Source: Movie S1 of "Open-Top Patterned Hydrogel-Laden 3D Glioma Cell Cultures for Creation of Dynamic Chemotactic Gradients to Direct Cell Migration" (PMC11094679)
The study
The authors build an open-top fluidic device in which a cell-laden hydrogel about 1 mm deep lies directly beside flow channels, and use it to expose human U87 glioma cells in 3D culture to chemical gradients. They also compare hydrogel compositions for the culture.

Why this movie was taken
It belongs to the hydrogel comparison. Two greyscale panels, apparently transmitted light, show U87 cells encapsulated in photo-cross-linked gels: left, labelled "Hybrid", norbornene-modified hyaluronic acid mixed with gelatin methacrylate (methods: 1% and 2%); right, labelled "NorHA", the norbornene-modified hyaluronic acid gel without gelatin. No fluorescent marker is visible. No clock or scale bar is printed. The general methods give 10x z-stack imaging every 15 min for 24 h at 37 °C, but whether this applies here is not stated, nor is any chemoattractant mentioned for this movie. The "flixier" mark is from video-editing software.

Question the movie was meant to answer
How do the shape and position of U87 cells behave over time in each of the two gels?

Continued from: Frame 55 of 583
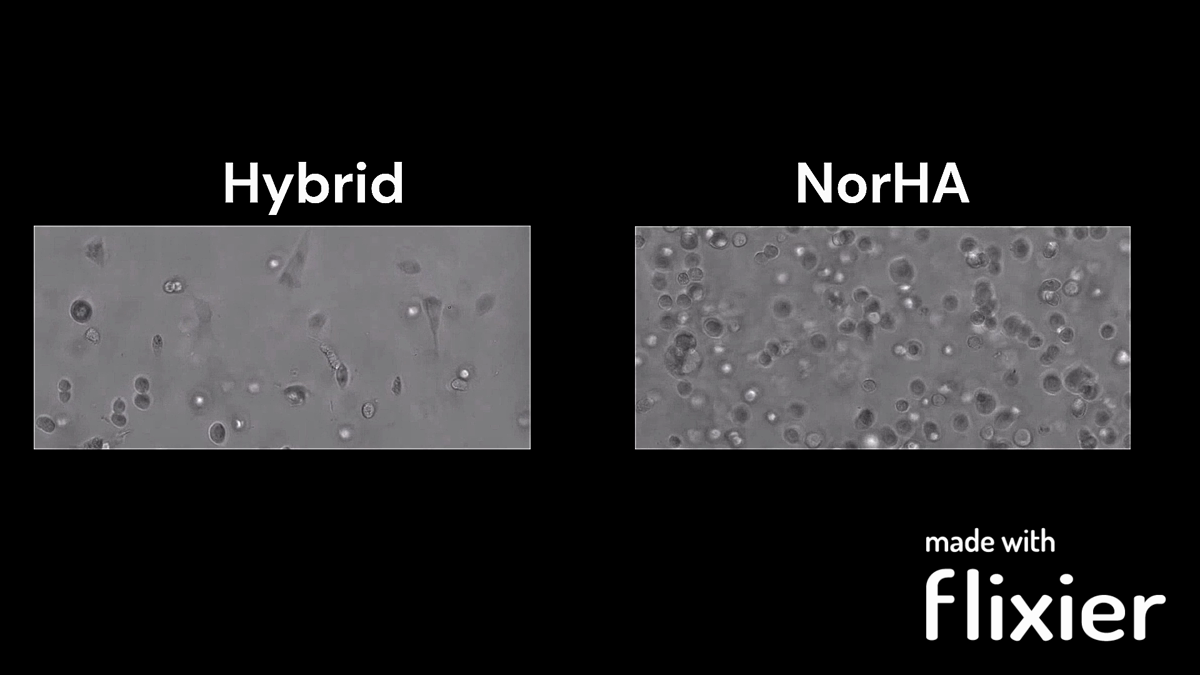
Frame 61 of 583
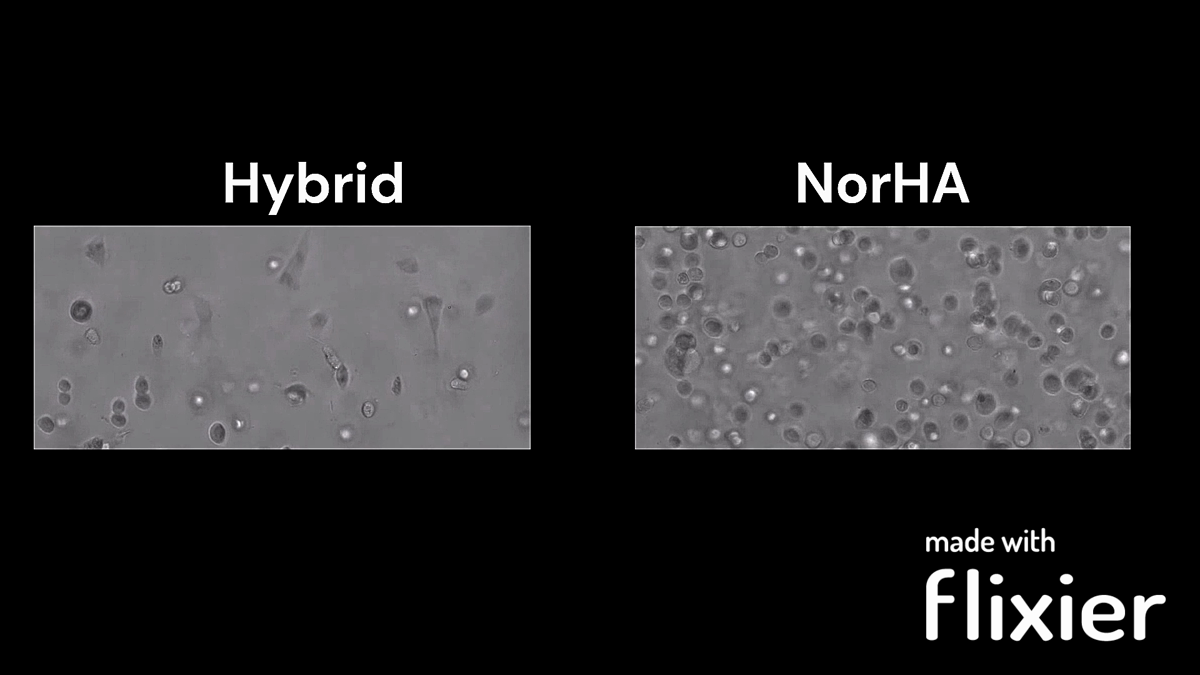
A NorHA cell body now changes shape enough to stand out from edge flicker. Near the chain of cells to the right of the central cells, a bean-shaped body develops a deep waist and reads as two lobes, without its centre moving. A dividing cell's actomyosin ring could pinch it this way, but no rounding or chromosome separation was seen beforehand, so blebbing or two overlapping cells shifting apart are equally possible. The mottled body beside the central cluster keeps its granular look, so that change was not a momentary flicker, although it still does not distinguish death from another state. Nearly all other NorHA cells hold their places: local deformation is possible here, but not visible travel.

In the hybrid gel, the narrowed oval above the tapered spindle broadens and becomes angular again, continuing its cycle of protrusion and contraction. The granular member of the linked pair gathers into a shorter, cleaner-edged body that now lies directly against its partner, with a thin fibre trailing where its round body used to be. The cell has therefore travelled along its own strand, probably by myosin-driven contraction of its rear. The large spindles remain anchored.

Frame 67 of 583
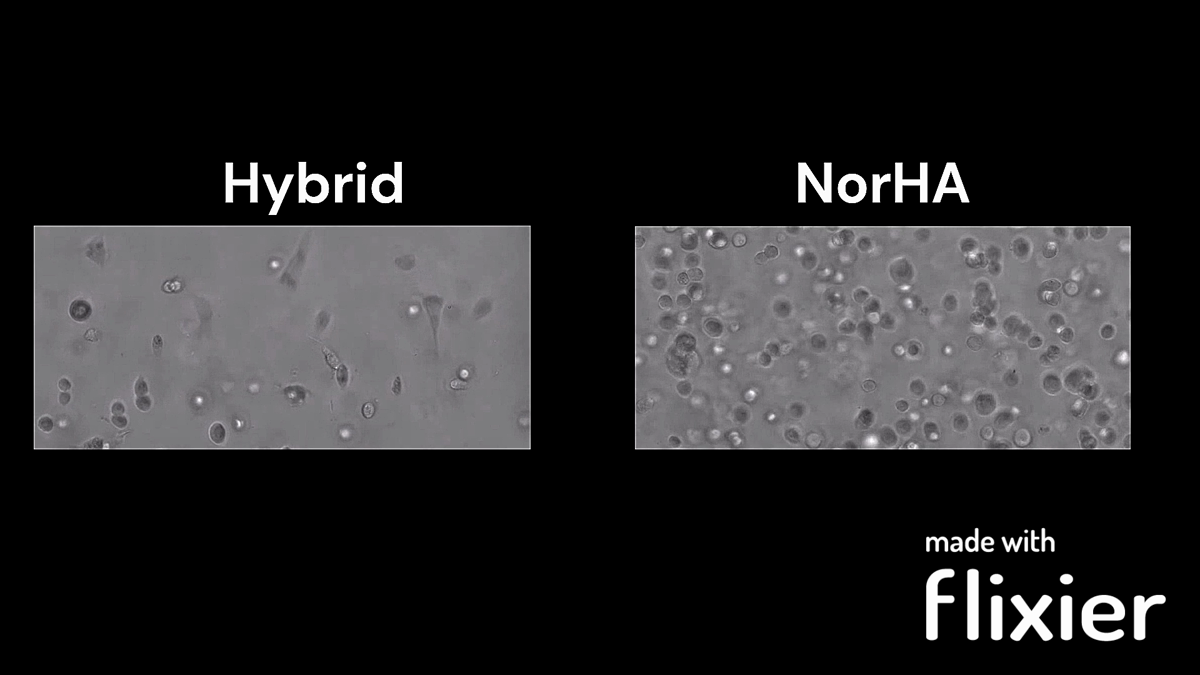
The hybrid gel's central mover comes out of its pause: the pale cell just above the linked pair, compact in the last interval, stretches into a longer oval with its axis slanting upward, while its centre barely shifts. Renewed actin protrusion along a gripped path would do this, though its soft edge leaves room for tilt through focus. The blocky cell below centre also draws out pointed ends, and the upper body of the lower-left doublet tapers. The oval above the tapered spindle does the opposite and rounds up, so each cell still keeps its own rhythm. The large spindles stay anchored.

In NorHA, a large round cell below the central cluster loses the small dark body at its upper edge and now has a flatter top. That body could have been cytoplasmic material, debris or a small cell that moved out of focus. The two-lobed body stays pinched, with a better-defined upper lobe, so its waist is not momentary, but division remains unproven. NorHA cell centres otherwise hold.

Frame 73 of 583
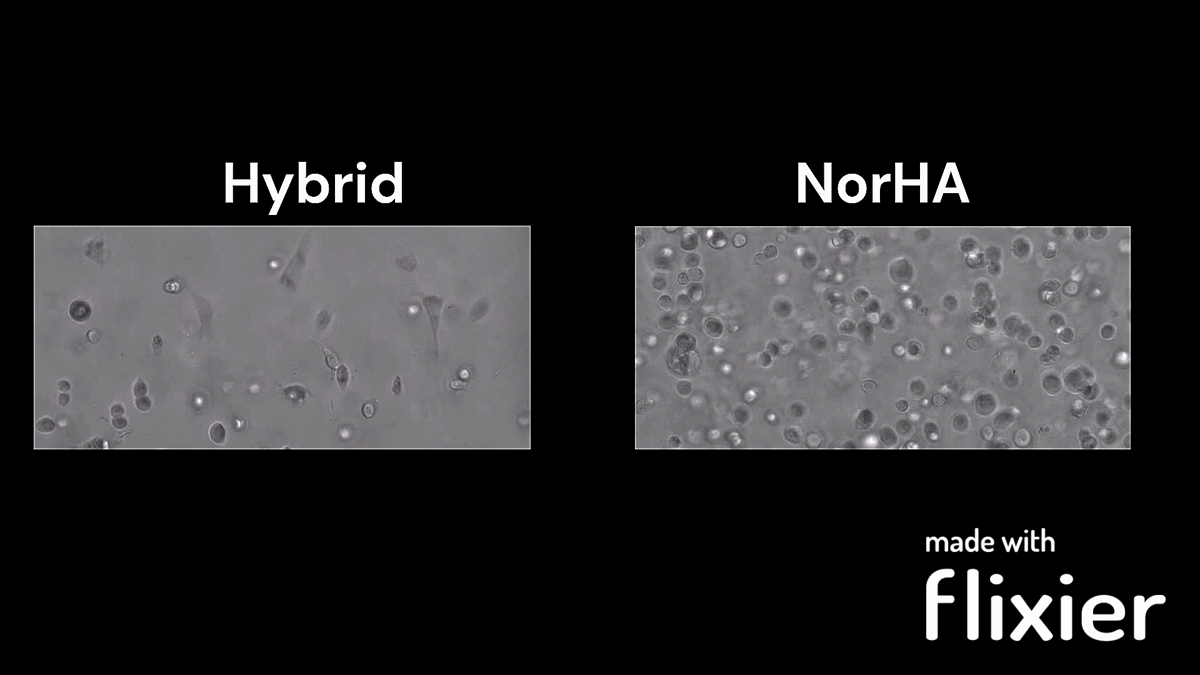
The pinched NorHA body now looks more like a cell blebbing than one dividing. Its two lobes come closer together and break into several dark, granular bulges, while its centre stays put. Cytokinesis should instead narrow a single waist between two daughters. Myosin pressure pushing out the cortex would fit, in a stressed, dying or merely confined cell, although overlap at different depths remains possible. A pale round cell left of the chain broadens into an oval in place. In the left clump, granular material is spreading into what remains of the clear space, so that swelling is reversible. The other NorHA cells keep their centres.

In the hybrid gel, the central mover keeps the stretched form it took in the last interval, so this extension lasts longer than earlier ones, probably because its ends now grip. The oval above the tapered spindle turns angular again, and a cell near the upper-left corner, round at the start, now lies flat and triangular. The round cell at the lower-left edge flattens into an oval, while the large spindles remain anchored. Travel is slow but adds up: the central mover lies about two cell diameters, and the oval about one and a half, from where they began.

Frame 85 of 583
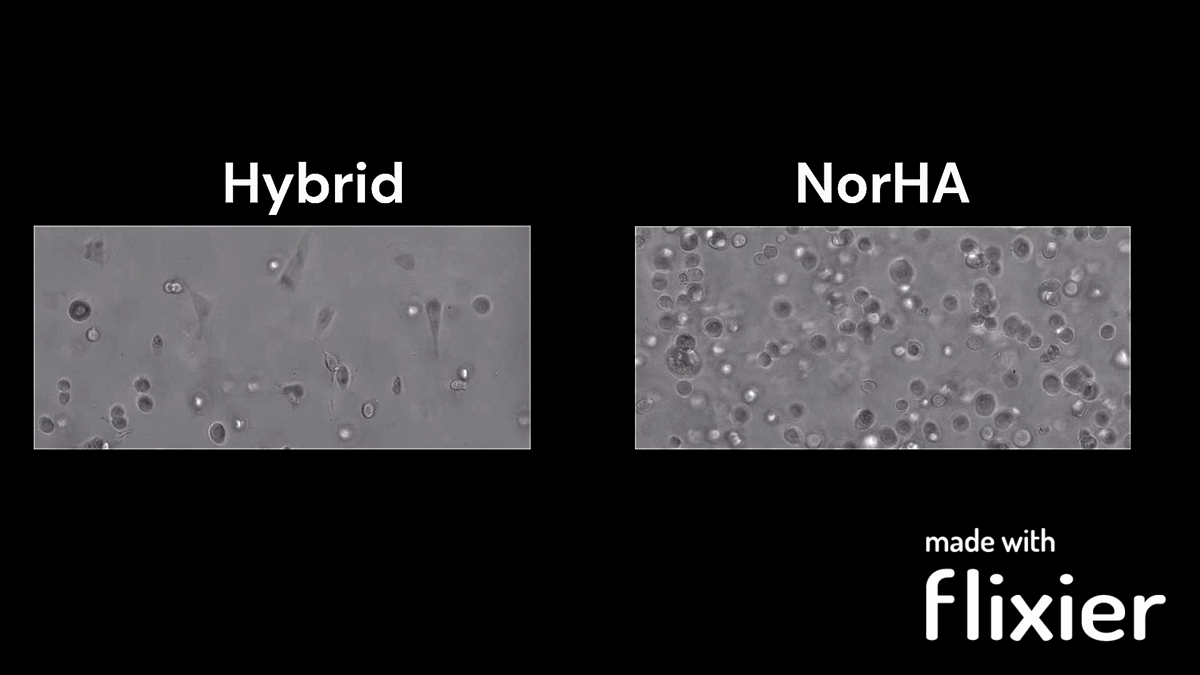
The far-right pale hybrid-gel cell stops cycling and rounds up: its slanting, drawn-out form becomes a darker, sharply bounded disc early in the interval and stays that way. Loss of adhesions and a tighter myosin cortex, as at mitotic entry, would do this, but so would simple retraction or a move into focus; two daughters would be needed to call it division. The cell at the left that pinched in two earlier now consists of two bodies of similar size that just touch. Rounding, a sudden equal pinch and lasting separation make division the best reading there, although no chromosomes were seen.

The tapered spindle narrows its broad end while its tail stays put, so even an anchored cell retracts part of its front. The pale central mover stays drawn out, its tail pointing toward the linked pair, with little net travel. The oval above the spindle edges further away from it.

NorHA cells keep their centres and outlines. The granular body near the chain persists without further breakup. The left clump has almost lost its clear space and is filled with granules, so its interior changes while its outline stays put.

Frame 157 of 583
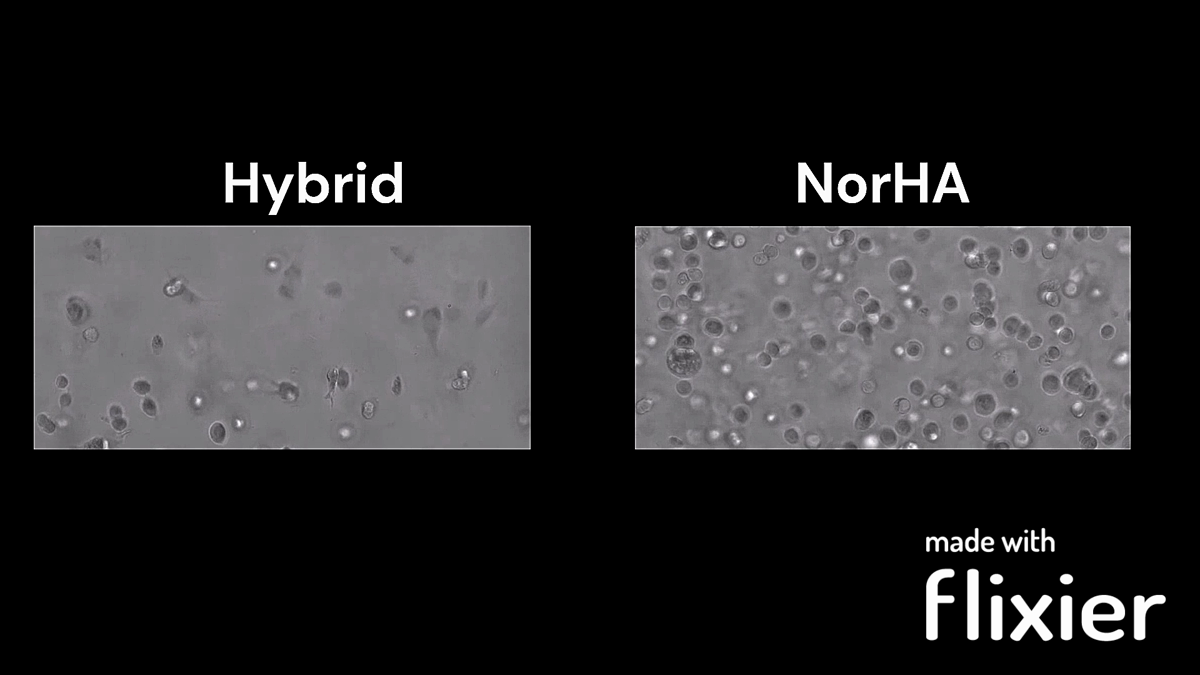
The far-right hybrid-gel cell has divided. Its compact disc splits into two touching bodies, which move apart and become pale, slanted ovals. Rounding for about an hour on the probable schedule, then two re-elongating daughters, supports mitosis, although no chromosomes are visible. At the lower-left edge, a round cell suddenly lengthens and gains a waist in the last step, perhaps another division.

The central mover leaves the linked pair by about two cell diameters. It advances while still elongated, drawing in its tail, and only then rounds. The granular member slides past its partner behind a forward process, leaving a thread that fades. Front extension with rear release would explain both.

The large spindles are no longer anchored. The triangular cell pulls in its tail toward the bright doublet and sends out a thin process at a new angle, while the tapered spindle's body slides toward its shortened tail.

NorHA centres hold, but several cells degenerate in place. The mottled body balloons into a pale ring. A small cell below centre turns granular, then swells around a clear vesicle. One lobe of the pinched body becomes smooth and round while the other shrinks to remnants.

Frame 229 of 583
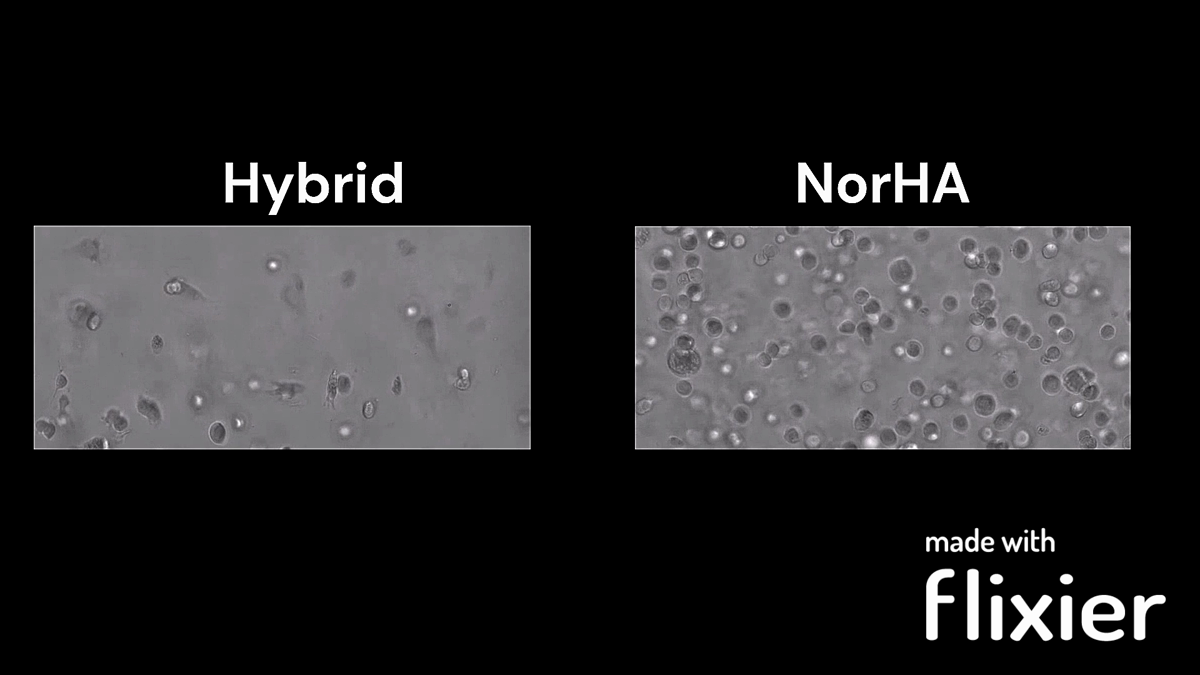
Hybrid-gel cells now move into contact with one another as well as reshape. The small round cell below the large oval at the left reaches its side early on, then stays beside it. Nearby, two touching cells close up into one ragged-edged body. One has probably crawled over the other, though engulfment or fusion could look similar. Chance meetings along soft paths would explain these contacts as well as attraction would.

The waisted cell at the lower-left edge becomes two touching rounded lobes, so it has probably divided. The two daughters near the left edge put out thin processes late on, regaining grip. The blocky cell below centre spreads into a flat, sideways-drawn form and holds it. The central mover pauses and then advances about one body length further from the linked pair. The two daughter cells at the far right stretch and fade.

NorHA cells stay in place, but not all stay intact. The small cell with the clear vesicle swells to nearly twice its width, then fades to faint remnants, as if its membrane had burst or it had left focus. In other work, vacuole-filled glioblastoma cells can end by rupturing (PMC6335761). The right clump turns lumpy while the left stays granular.

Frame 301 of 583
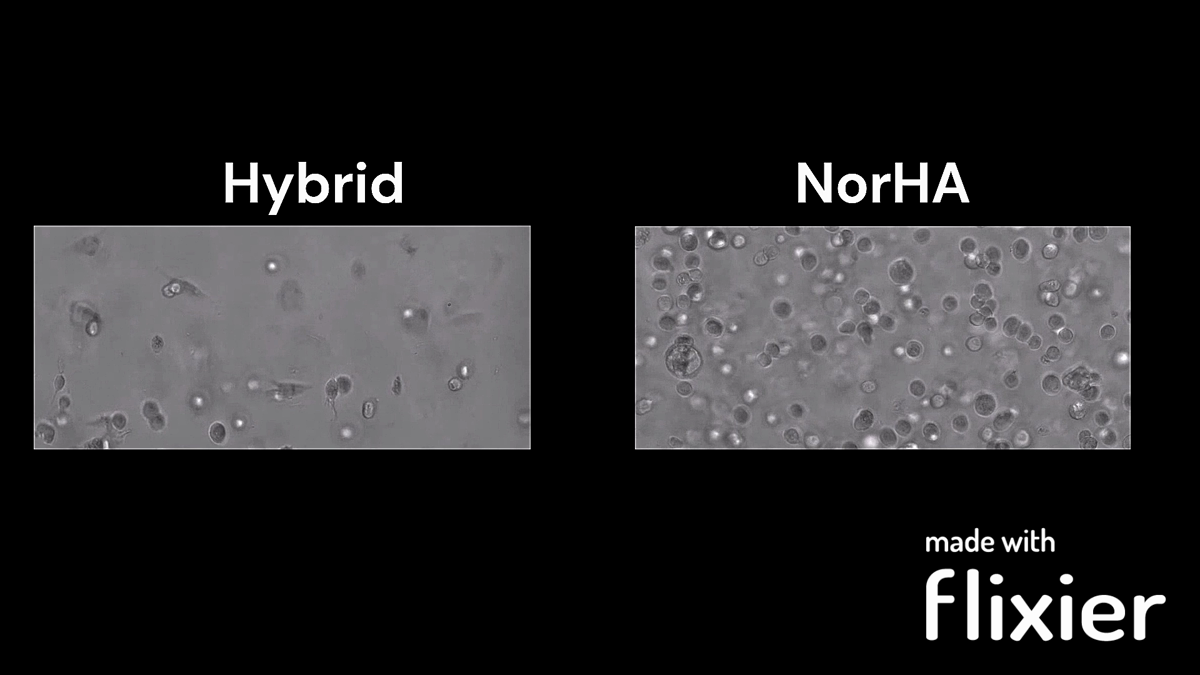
The merged pair in the hybrid gel comes apart again, which argues against the lasting fusion or engulfment I left open. The ragged body at lower left first draws out a tail, then retracts it and resolves into two rounded, touching bodies. Two overlapping cells sliding apart fits best. The small cell tucked against the large oval shifts across its side and returns below it, so that contact is loose and mobile.

Retraction dominates elsewhere. The tapered spindle loses its tail and compacts beside its bright neighbour, and the granular member of the linked pair rounds its body late, leaving a thin trailing process. Myosin contraction with release of rear adhesions would explain both. The pale cell above centre broadens instead, and the sideways-spread cell holds its form.

In NorHA, single cells still stay put, but the clumps change. The left one swells slightly and a clear space reopens inside it after a long granular spell, so its vacuole-like clearing comes and goes. The right one becomes lumpier, and a bright round cell just below it begins to enlarge late. Fluid uptake into vacuoles, blebbing or degeneration could do this, so activity here is not migration.

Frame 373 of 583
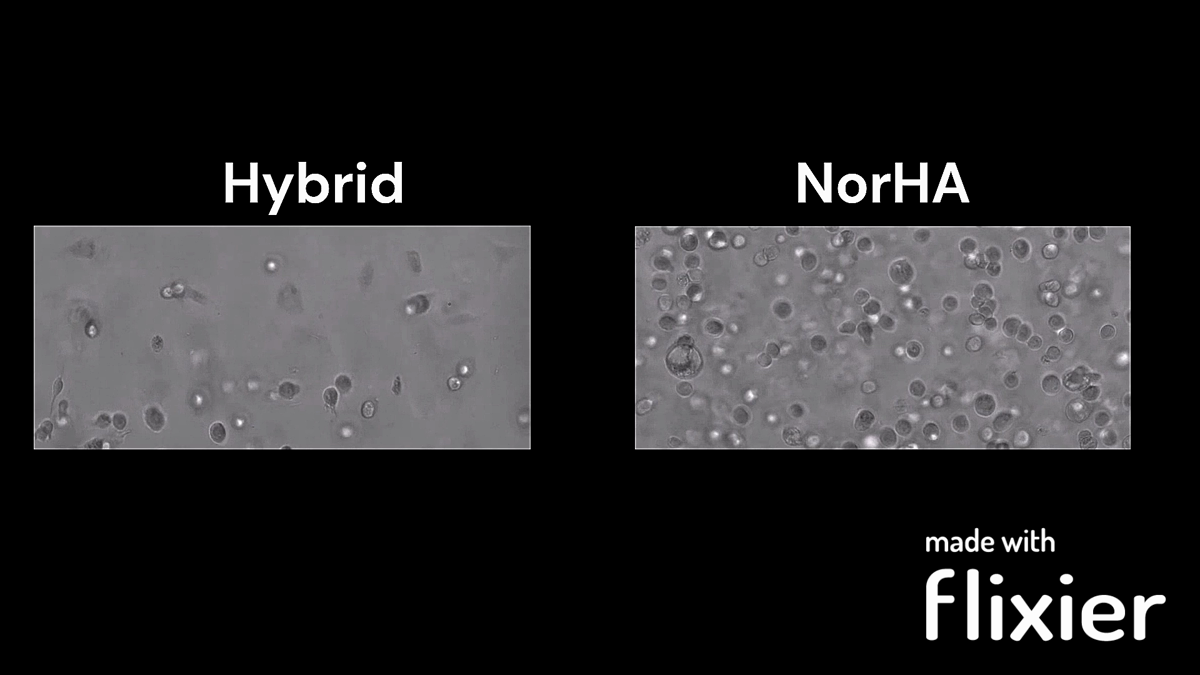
Another hybrid-gel cell divides: the tapered cell beside the bright doublet thickens, rounds into a compact ball, then splits into two touching bodies that re-elongate as a pale, drawn-out pair. Mitotic cells typically loosen adhesions and stiffen their actomyosin cortex to round up, and daughters re-adhere afterwards. On the probable schedule the compact ball lasts only about half an hour before two bodies appear, which fits normal mitosis and cytokinesis, though no chromosomes are visible.

The sideways-spread cell, stable until now, retracts its processes and becomes round late on. It could be entering mitosis or only releasing its grip; daughters would decide. At lower left the two cells that had come apart close up again into one smooth, rounded body with no visible boundary, by stacking in depth or by fusing. The granular member of the linked pair draws in its trailing process while its body barely advances.

NorHA cells remain in place. The bright cell below the right clump swells steadily into a wide, thin-walled ring, and a cell near the lower edge turns granular. The left clump's clear space grows. These changes favour vacuolation or degeneration over migration, without proving death.

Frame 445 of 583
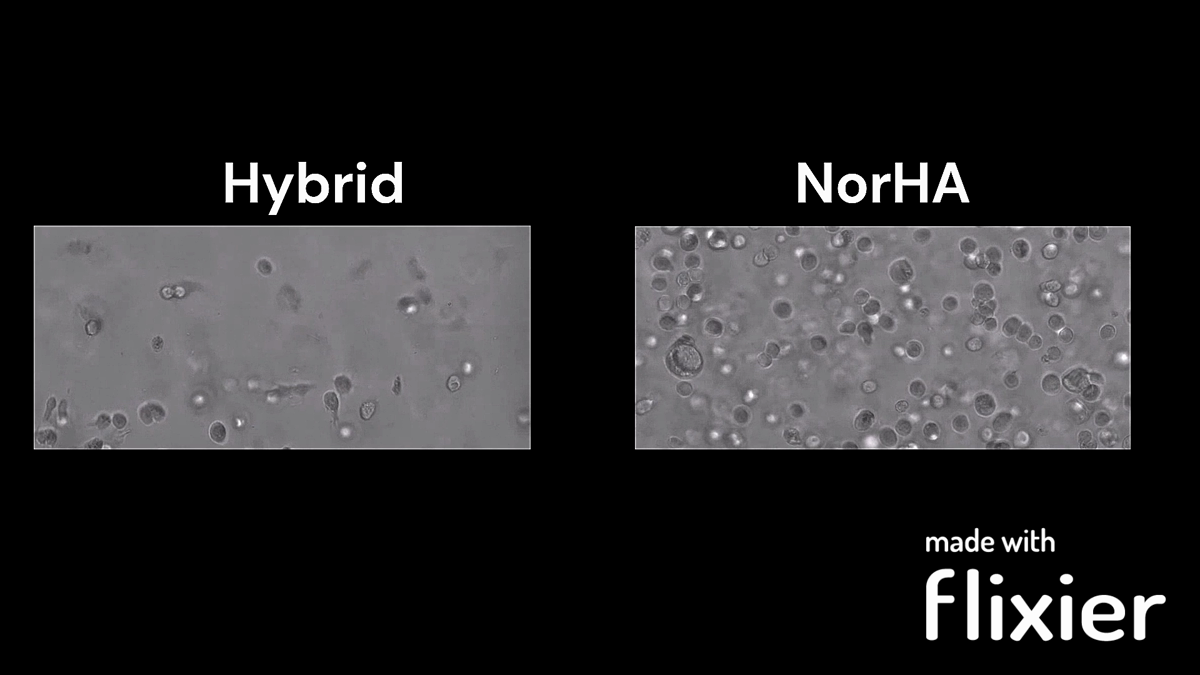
Two hybrid-gel cells complete division, which settles the question left open about the sideways-spread cell. It was rounding for mitosis: the ball splits into two touching bodies, which quickly flatten into a thin sideways chain. The daughters re-spread roughly along their mother's old axis, perhaps following retained adhesions or a path she had opened. The dark cell beside a bright spot at upper right also rounds and pinches into two; one daughter blebs briefly, as cells often do around cytokinesis, and one fades. On the probable schedule, each stays round for one to two hours, plausible for mitosis, though no chromosomes are visible.

The bright cell near the top becomes a dark disc and shifts slightly while its neighbours keep their focus, so it has probably moved in depth. The rounded body at lower left becomes angular and then two-lobed; since two cells went into it, they are probably sliding apart, though fusion followed by division is possible.

NorHA cells stay in place. The left clump's clear space enlarges and turns finely granular. The vesicle that had faded below centre reappears as a wide, clear ring, then collapses abruptly into a small granular body, like a swollen cell bursting.

